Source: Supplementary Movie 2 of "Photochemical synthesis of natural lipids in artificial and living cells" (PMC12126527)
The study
The authors work on a light-driven reaction in water, without enzymes, meant to join a fatty tail (NHPI ester 2b) to a single-chain lysolipid (1b) to give the natural phospholipid POPC. The dye eosin Y is the photocatalyst and BNAH the reducing agent. They film such mixtures under the microscope, with and without light or catalyst.

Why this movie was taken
It follows POPC vesicles already formed in situ while they are kept under green light; other movies start from the unreacted mixture or serve as controls without light or without eosin Y. There are no living cells. In the paper's slide method, 1 to 2 µL of reaction mixture in PBS lies under a coverslip, and the microscope's own excitation light (530–580 nm) drives the reaction. Single panel, greyscale phase contrast, no fluorescent marker; grey levels reflect optical phase differences, not a label. The movie covers 15 min; no clock is printed. The white bar at lower right is a scale bar with no printed length.

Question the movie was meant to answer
What, if anything, happens to the size, shape and number of the vesicles during continued green illumination?

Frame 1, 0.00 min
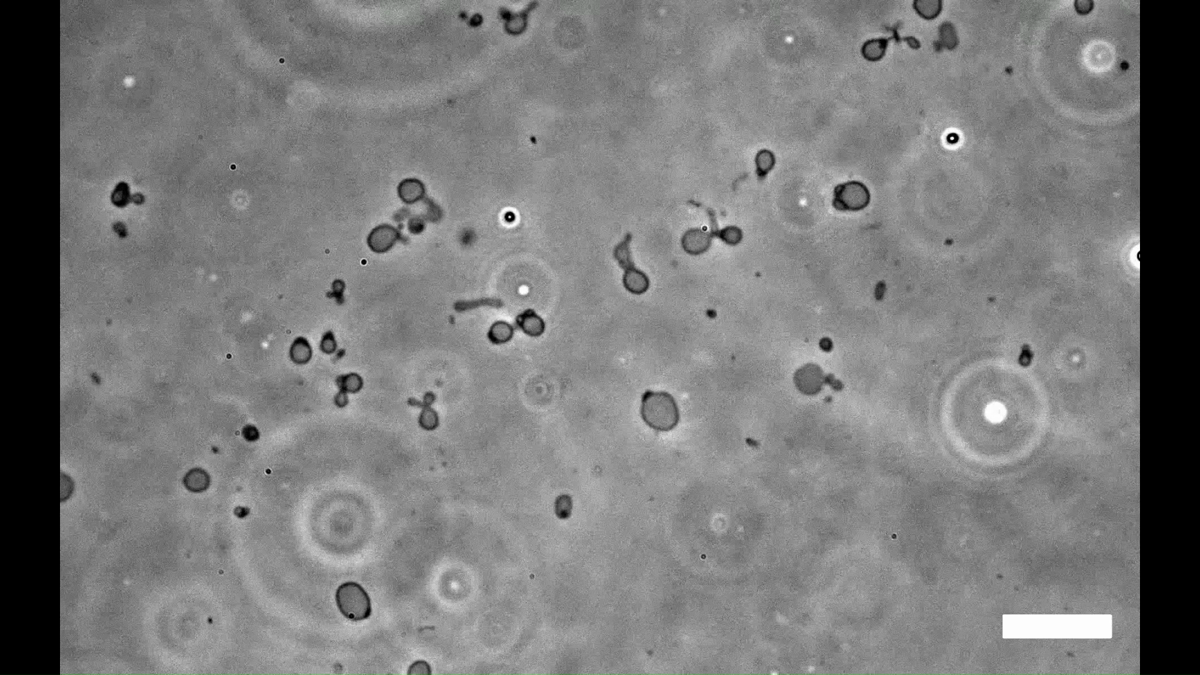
These vesicles are synthetic membranes, sealed bilayers of POPC built in situ from two simpler parts. Lysolipid 1b has one tail and, like lysolipids generally, favours micelles over stable bilayers. The NHPI ester 2b supplies the second tail. Eosin Y absorbs green light and, with BNAH giving electrons, probably reduces the ester so that it fragments to a carbon radical, which couples to the lysolipid. The two-tailed product packs into flat sheets that close around water. Continued illumination now tests whether existing vesicles change: new POPC could insert and add area, while leftover lysolipid, ester or by-products could instead alter curvature or leak through the membrane.

At the start, the population is already mixed. Rounded vesicles with dark rims and grey lumens, such as the large one near the centre, sit among many that carry small buds, paired lobes or short tubes. The grey lumens suggest contents optically denser than the medium. The lobes and tubes suggest more membrane area than a sphere of that volume needs, although adhesion between separate vesicles could look similar. Small dark bodies may be compact or multilamellar lipid aggregates. The bright, ringed objects are out of focus and could be ester-rich droplets, but phase contrast cannot identify them. One frame cannot show growth or division.

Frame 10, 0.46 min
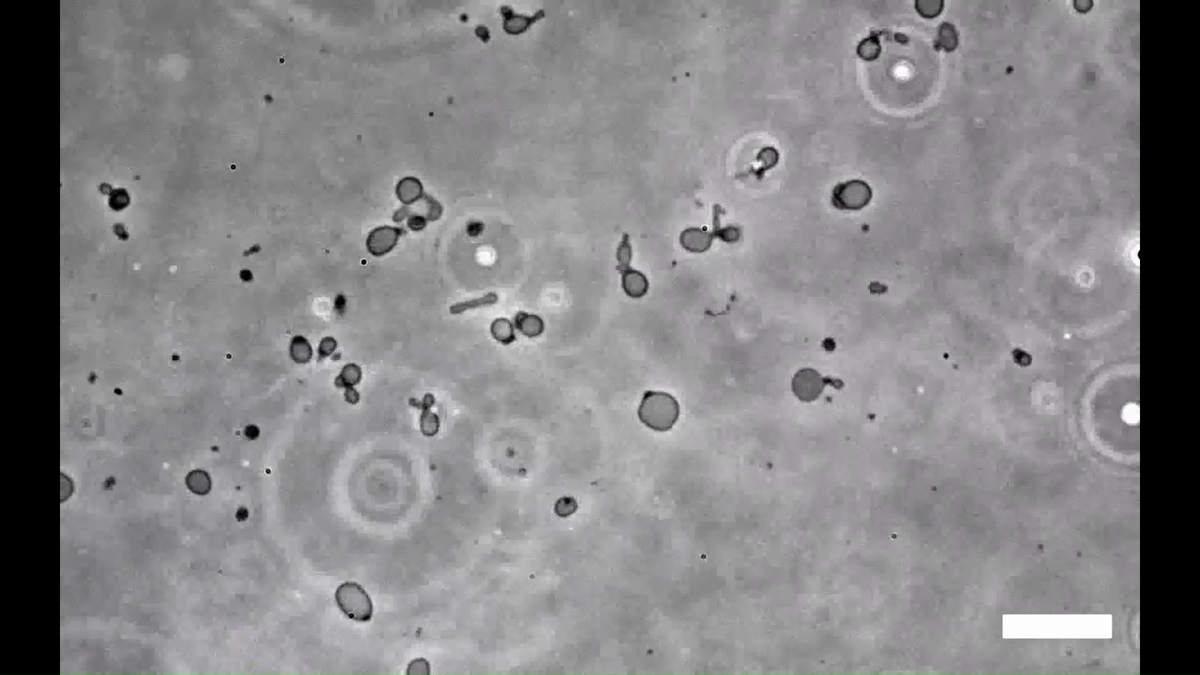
Over the first half minute the vesicles keep their sizes and connections, so there is no resolvable growth or division yet. The membranes are soft and mobile, however. The free tubule near the centre bends and then straightens at about the same length, and the lobes on the tailed and clustered vesicles turn and change outline while staying attached. This is what thermal motion would do to fluid bilayers with spare area, so these changes need no new POPC.

The larger vesicles barely move, probably because they have settled on the glass or are held by neighbours. The bright, ringed bodies instead drift past them, and two that began as compact dark-centred spots with bright halos spread into wide rings, meaning they left the focal plane. That fits free droplets, possibly unreacted ester, but not yet their consumption. Small dark bodies also come and go as they move through focus, so their changing number is not evidence of new vesicles.

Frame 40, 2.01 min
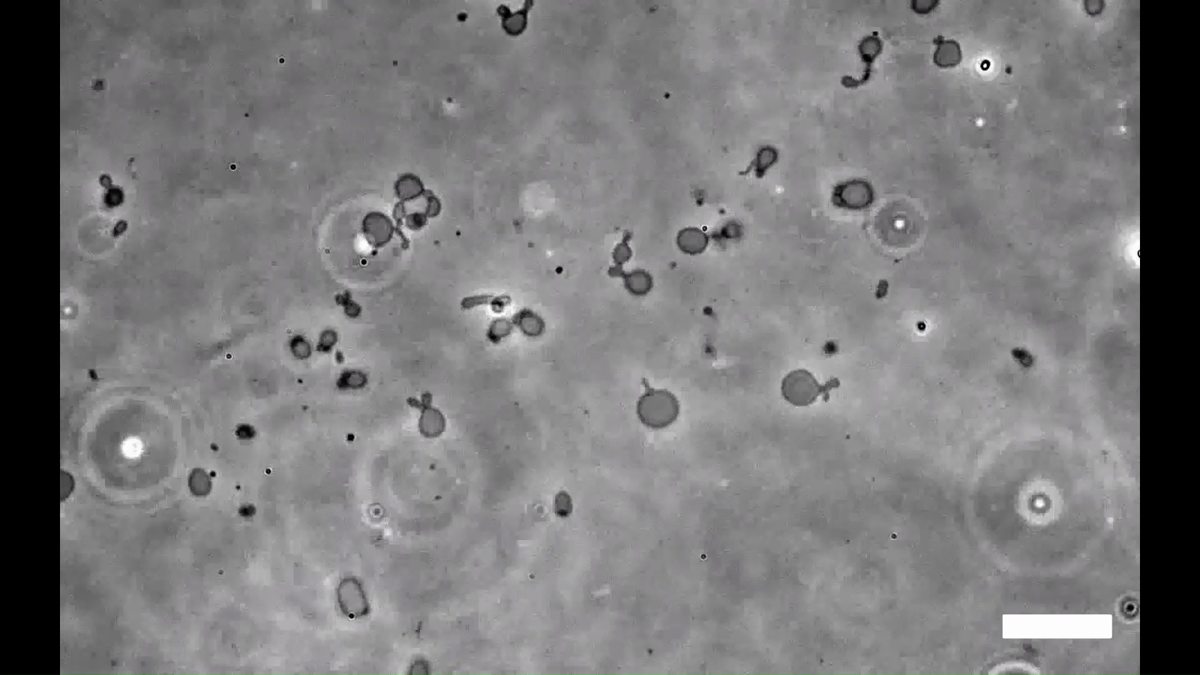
Several vesicles are already growing, although fission is not visible. Between 0.46 and 2.01 min the two-lobed vesicle left of centre widens by roughly a fifth, the tailed vesicle at upper right by about an eighth, and the large tailed one right of centre by a little under a tenth, while the large central vesicle keeps its width. Focus alone would not enlarge some neighbours and spare others. New POPC is the likely source of the added membrane, with water following, but uptake of leftover lysolipid or unseen aggregates could contribute.

The central vesicle may put its extra area elsewhere. Angular at 0.46 min with only a dark spot on its rim, it is rounder and carries a short stalk there by 2.01 min. Area added faster than the lumen gains water could push out such a stalk, as could asymmetric insertion that bends the membrane outward; a tube hidden against its parent could also have swung into view. The spindle-shaped lobe of one paired vesicle has become a string of smaller lobes.

One three-lobed group near the left looks more compact, probably because it turned or folded; fusion is not shown. The free tubule bends without lengthening or thickening, so not every membrane gains area. Ringed droplets still drift through, so they give no evidence of consumption.

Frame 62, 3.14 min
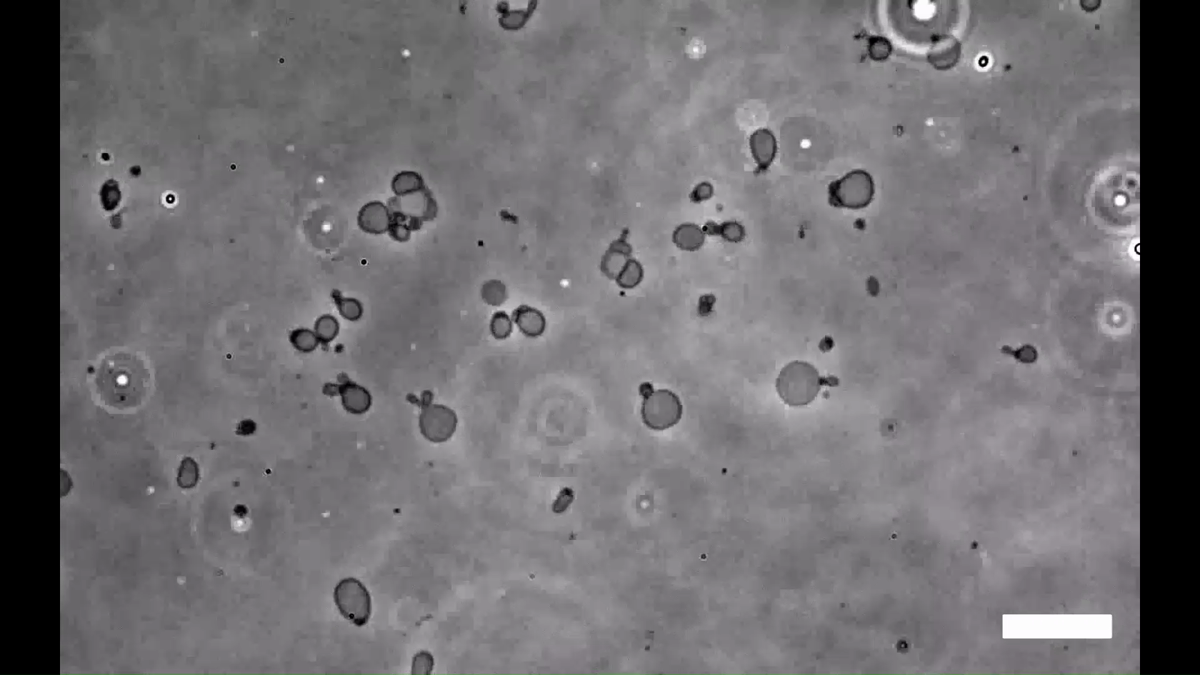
Vesicles go on enlarging, and one membrane changes shape abruptly. The free tubule keeps its length until about 2.4 min, bends sharply, then turns from a short bent rod into a round body between 2.63 and 2.68 min and stays round. That is within about three seconds, too fast for new lipid to build it. Its outline covers the same area before and after, so if it is now a sphere its volume has about doubled and its membrane area is similar or slightly larger. Water probably entered, through osmotic imbalance or a leaky membrane, but a flattened disc of little more volume cannot be excluded.

The two-lobed vesicle left of centre keeps widening up to 3.09 min, with both lobes still attached, so it is gaining membrane and not only rounding up. At 3.14 min almost every outline sharpens at once, and in that single step this vesicle and the large one right of centre look about 15 to 20% wider while the central and lowest vesicles do not. Refocusing or a pause in the recording may explain the suddenness, so the rate at this step is not trustworthy.

The tailed vesicle at upper right is now a larger pear with little tail, and probably took up tube membrane as it swelled. The central vesicle's stalk has become a compact bud. Paired and clustered vesicles press together, without proven fusion or division.

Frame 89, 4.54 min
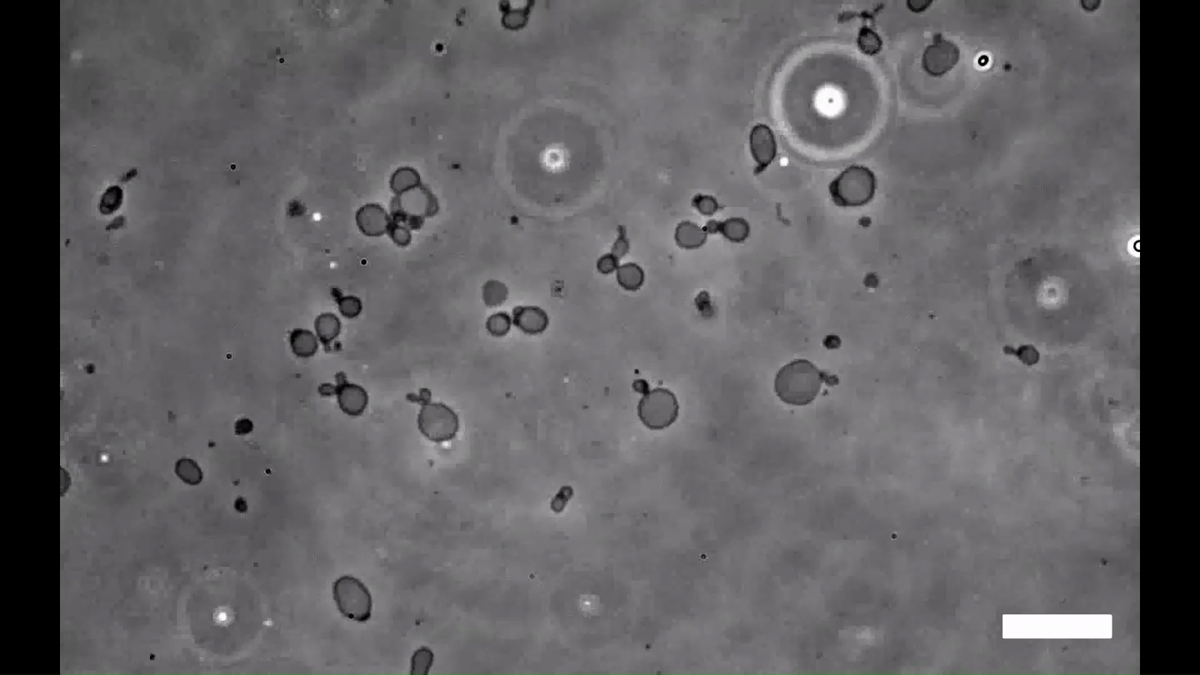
Growth continues at a slower pace, alongside rearrangement of existing membrane. The two-lobed vesicle left of centre, the large one right of centre and the pear at upper right each widen by about 4 to 6%, which means roughly a tenth more membrane area if they stay near-spherical. Their buds and tails remain attached, so this area does not come from visibly absorbing them. The central vesicle stays the same size, so supply is uneven.

The clearest change in shape is in the three-lobed group near the centre. Within about 15 s of 3.14 min its pressed-together lobes open into a looser chain, and by 4.54 min a round vesicle is joined to a smaller lobe and a tapering extension. Rotation or loss of adhesion could explain this without new POPC, and the lobes still touch, so division is not shown.

Below it, a short rod sometimes looks like two joined lobes, but this is because a dark granule on or inside it moves between its end and its middle. It probably marks a small aggregate, not a dividing waist. The small rod on the right is tumbling: its final round outline is probably an end-on view.

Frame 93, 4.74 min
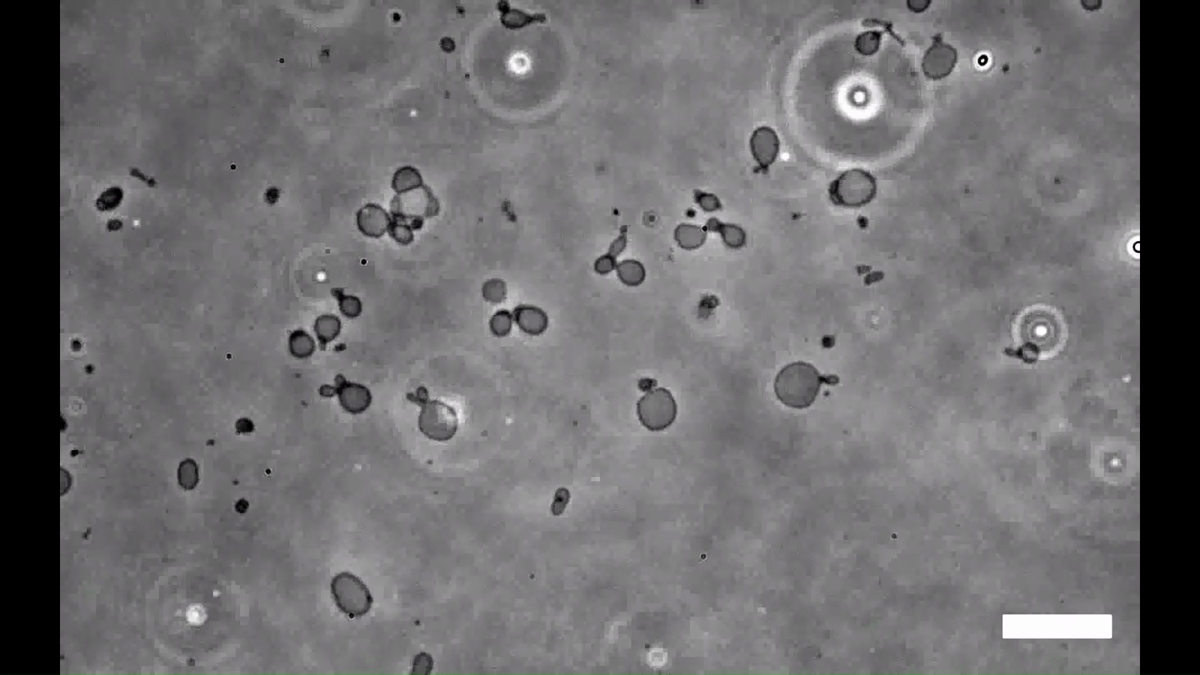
Over these 12 seconds the vesicles neither grow nor divide visibly. Large bodies keep their diameters and attached buds, so any POPC insertion is too slow to resolve here, while thermal motion keeps turning the smaller membranes.

The small round body on the right becomes a rod again, which supports tumbling. The second small body beside it is not a daughter: it first appears as a separate blur and sharpens as it enters focus. The rod below the central vesicles again shows its dark granule near one end at 4.59 min and nearer the middle afterwards, with a smooth outline around it, so the granule moves while the membrane stays one piece.

Near the far-left vesicle, a short tubule swings away, returns, then lies clear of the body again. It may be held by an unresolved tether or simply be diffusing nearby, so fission is not shown. Droplets passing out of focus also brighten some lumens, which should not be read as leakage.

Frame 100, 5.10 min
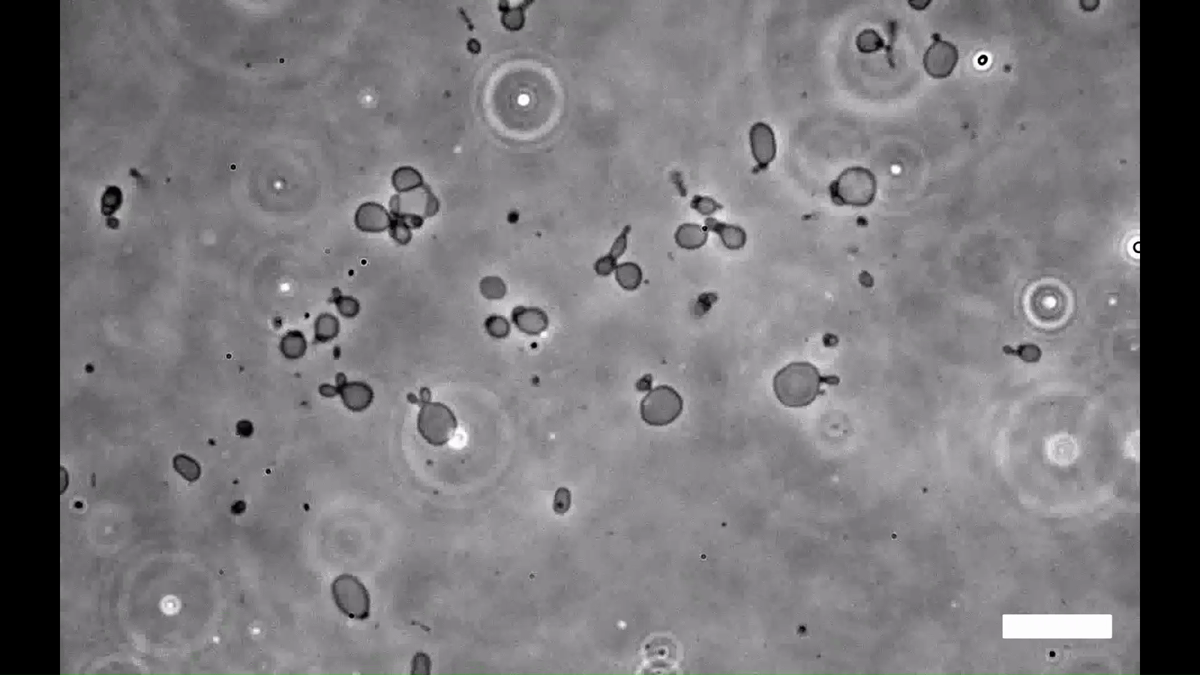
The membranes keep fluctuating, but the vesicles neither grow nor divide visibly over these 20 seconds. The pear-shaped vesicle at upper right narrows, broadens again by 5.05 min, then narrows once more, while the large budded vesicles change outline slightly at nearly constant diameter. Such reversible changes suggest that some membranes are still floppy, so growth has not drawn them taut. The two lobes on the vesicle left of centre now spread apart but stay attached, most likely by pivoting.

Contacts also shift. The small budded vesicle above the linked pair right of centre, which had a visible gap below it at 3.14 to 4.74 min, touches the link between the pair at 4.95 min. It probably drifted or was drawn into contact.

The tumbling rod on the right loses its neighbour from view after the two lie end to end at 4.95 min. Their variable spacing fits two independently diffusing bodies, not a dividing one. A thin, bent filament nearby reorients between frames, probably a free lipid tubule.

A bright droplet crosses the large vesicle at upper right and emerges beyond it, with no lasting change in vesicle size. It probably passed above the membrane, so this gives no sign of fusion or bulk lipid delivery.

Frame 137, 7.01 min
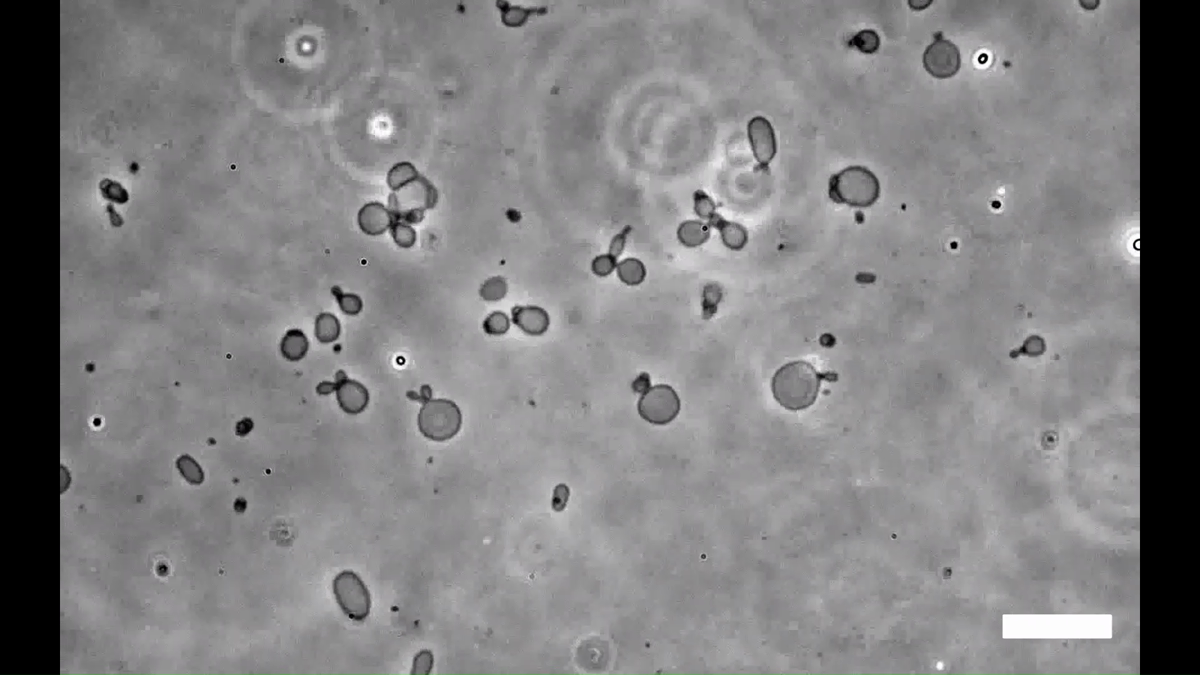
Slow growth is resolved over these two minutes. The two-lobed vesicle left of centre widens by about 7%, and the large one right of centre, the dark-rimmed one and the pear by about 4 to 5%, while the central vesicle hardly changes. For near-spherical bodies this means very roughly a tenth more membrane area, too much for elastic stretching of a lipid bilayer, so lipid was probably added while water entered. Buds persist without pinching off and are not visibly used up. The response is uneven, and some membranes stay slack: the elongated vesicles stay elongated and the pear still fluctuates.

The two-lobed vesicle also goes from an oval to a near-circle by about 5.7 min and mostly stays round, so part of its change is rounding. The small budded vesicle above the linked pair now rests against their link for most of this interval, by adhesion or through a neck too small to see.

The branched filament on the small upper-right vesicle is an attached, mobile tubule: it swings out at about 6.0 min, is hidden at 6.39 min and is back within seconds, then folds away again by 7.01 min. The small rod keeps tumbling, and no division is resolved.

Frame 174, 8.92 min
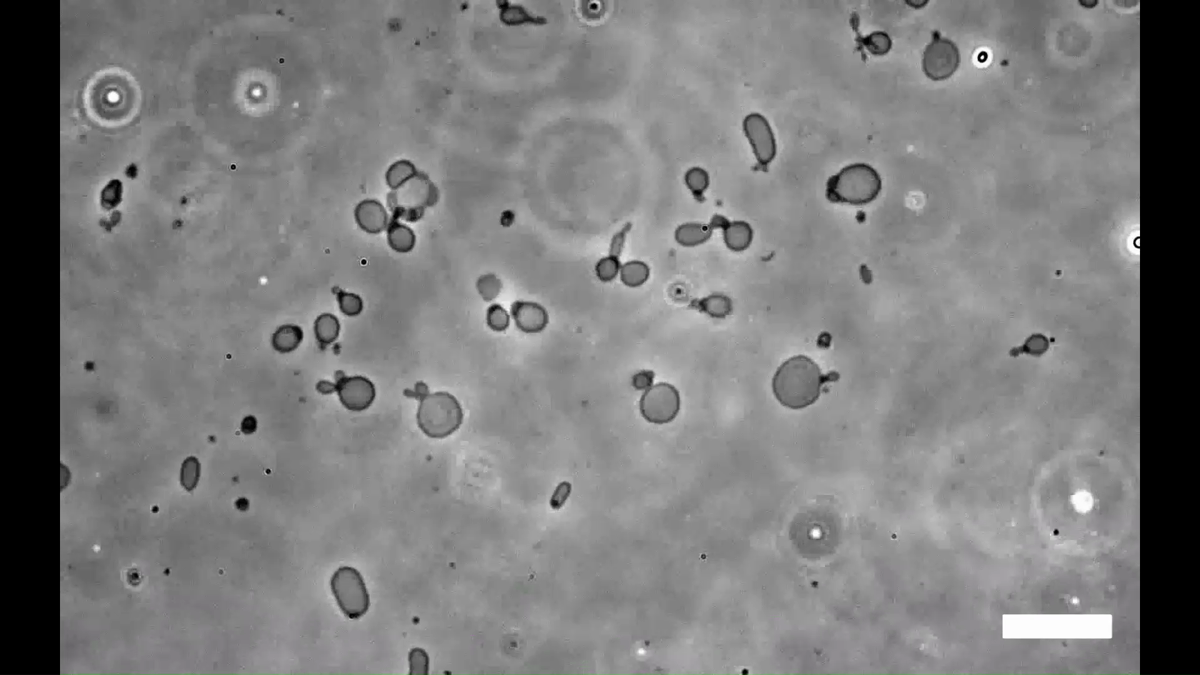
Growth continues while one contact is lost. The two-lobed vesicle left of centre, the large one right of centre, the dark-rimmed one, the pear and the right member of the linked pair each widen by about 4 to 6%, whereas the central vesicle does not. Steady gain in some vesicles beside a constant neighbour fits uneven insertion of new lipid, and not focus.

The small budded vesicle above the linked pair still touches their link at 7.63 min, tumbles out of focus, stands clear by 7.94 min and stays apart through 8.92 min, keeping its bud. Because a visible gap already separated it from the pair at 3.14 to 4.74 min, this is more likely release of an adhering vesicle than fission; an unresolved tether could still hold it nearby. Its former partners remain joined, and the left one stretches.

Shapes remain soft on top of the growth: the budded upper-right vesicle is oval again and the pear-shaped one elongates, so extra area has not been fully taken up as volume. The branched filament on the small upper-right vesicle is visible again. The elongated vesicle at lower left looks round at 8.61 min, then elongated again, as tumbling predicts.

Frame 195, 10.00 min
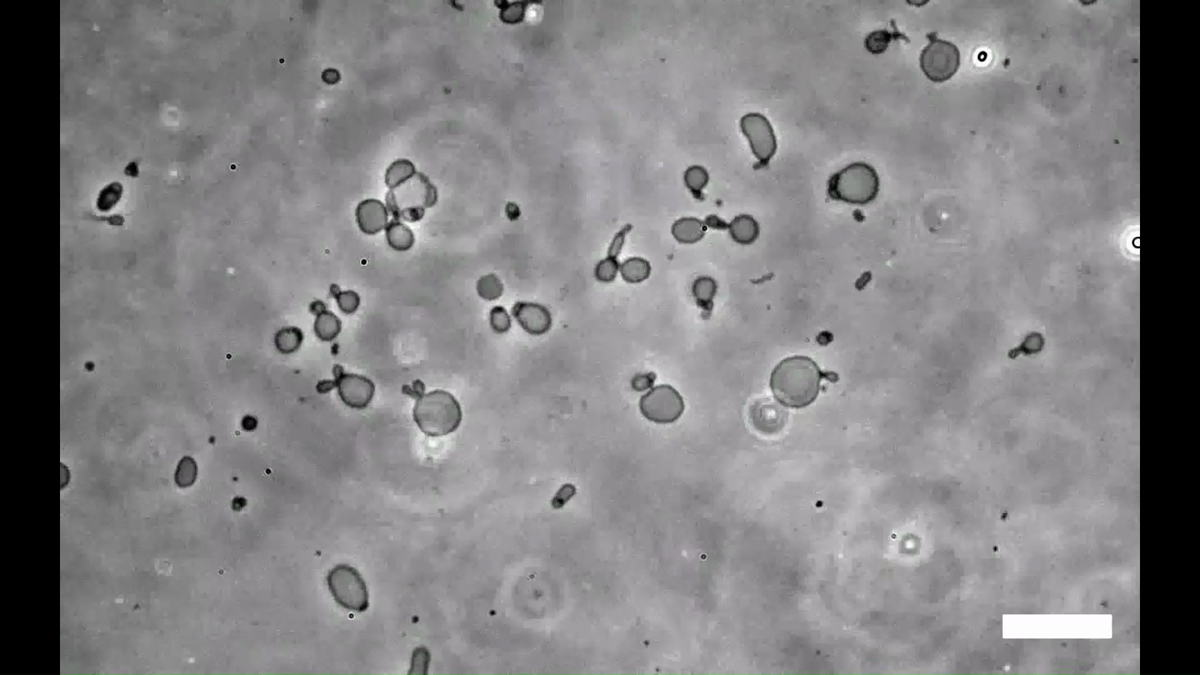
Several of the larger vesicles now seem floppier, suggesting spare membrane area rather than tight swelling. The budded vesicle below centre goes from round to tall and then to a broader, uneven outline, while the two large budded vesicles on either side become slightly angular or pointed and then rounder again. The elongated vesicle at upper right ends bent. Diameters barely change, so slow POPC insertion or slight water loss could lower membrane tension, but thermal undulation of existing area is enough to explain these reversible shapes.

The lobe that separated earlier stays apart, with no sign of rejoining. Its former partners remain linked through a small dark lobe even as their bodies spread apart, and the left one alternates between elongated and rounder. The filament on the small upper-right vesicle disappears by 9.64 min and reappears on the opposite side, strengthening the case for turning. In the left group, a bud-like body appears above one vesicle at about 9.28 min; rotation or attachment of a passing aggregate could explain it, so new budding is unproven.

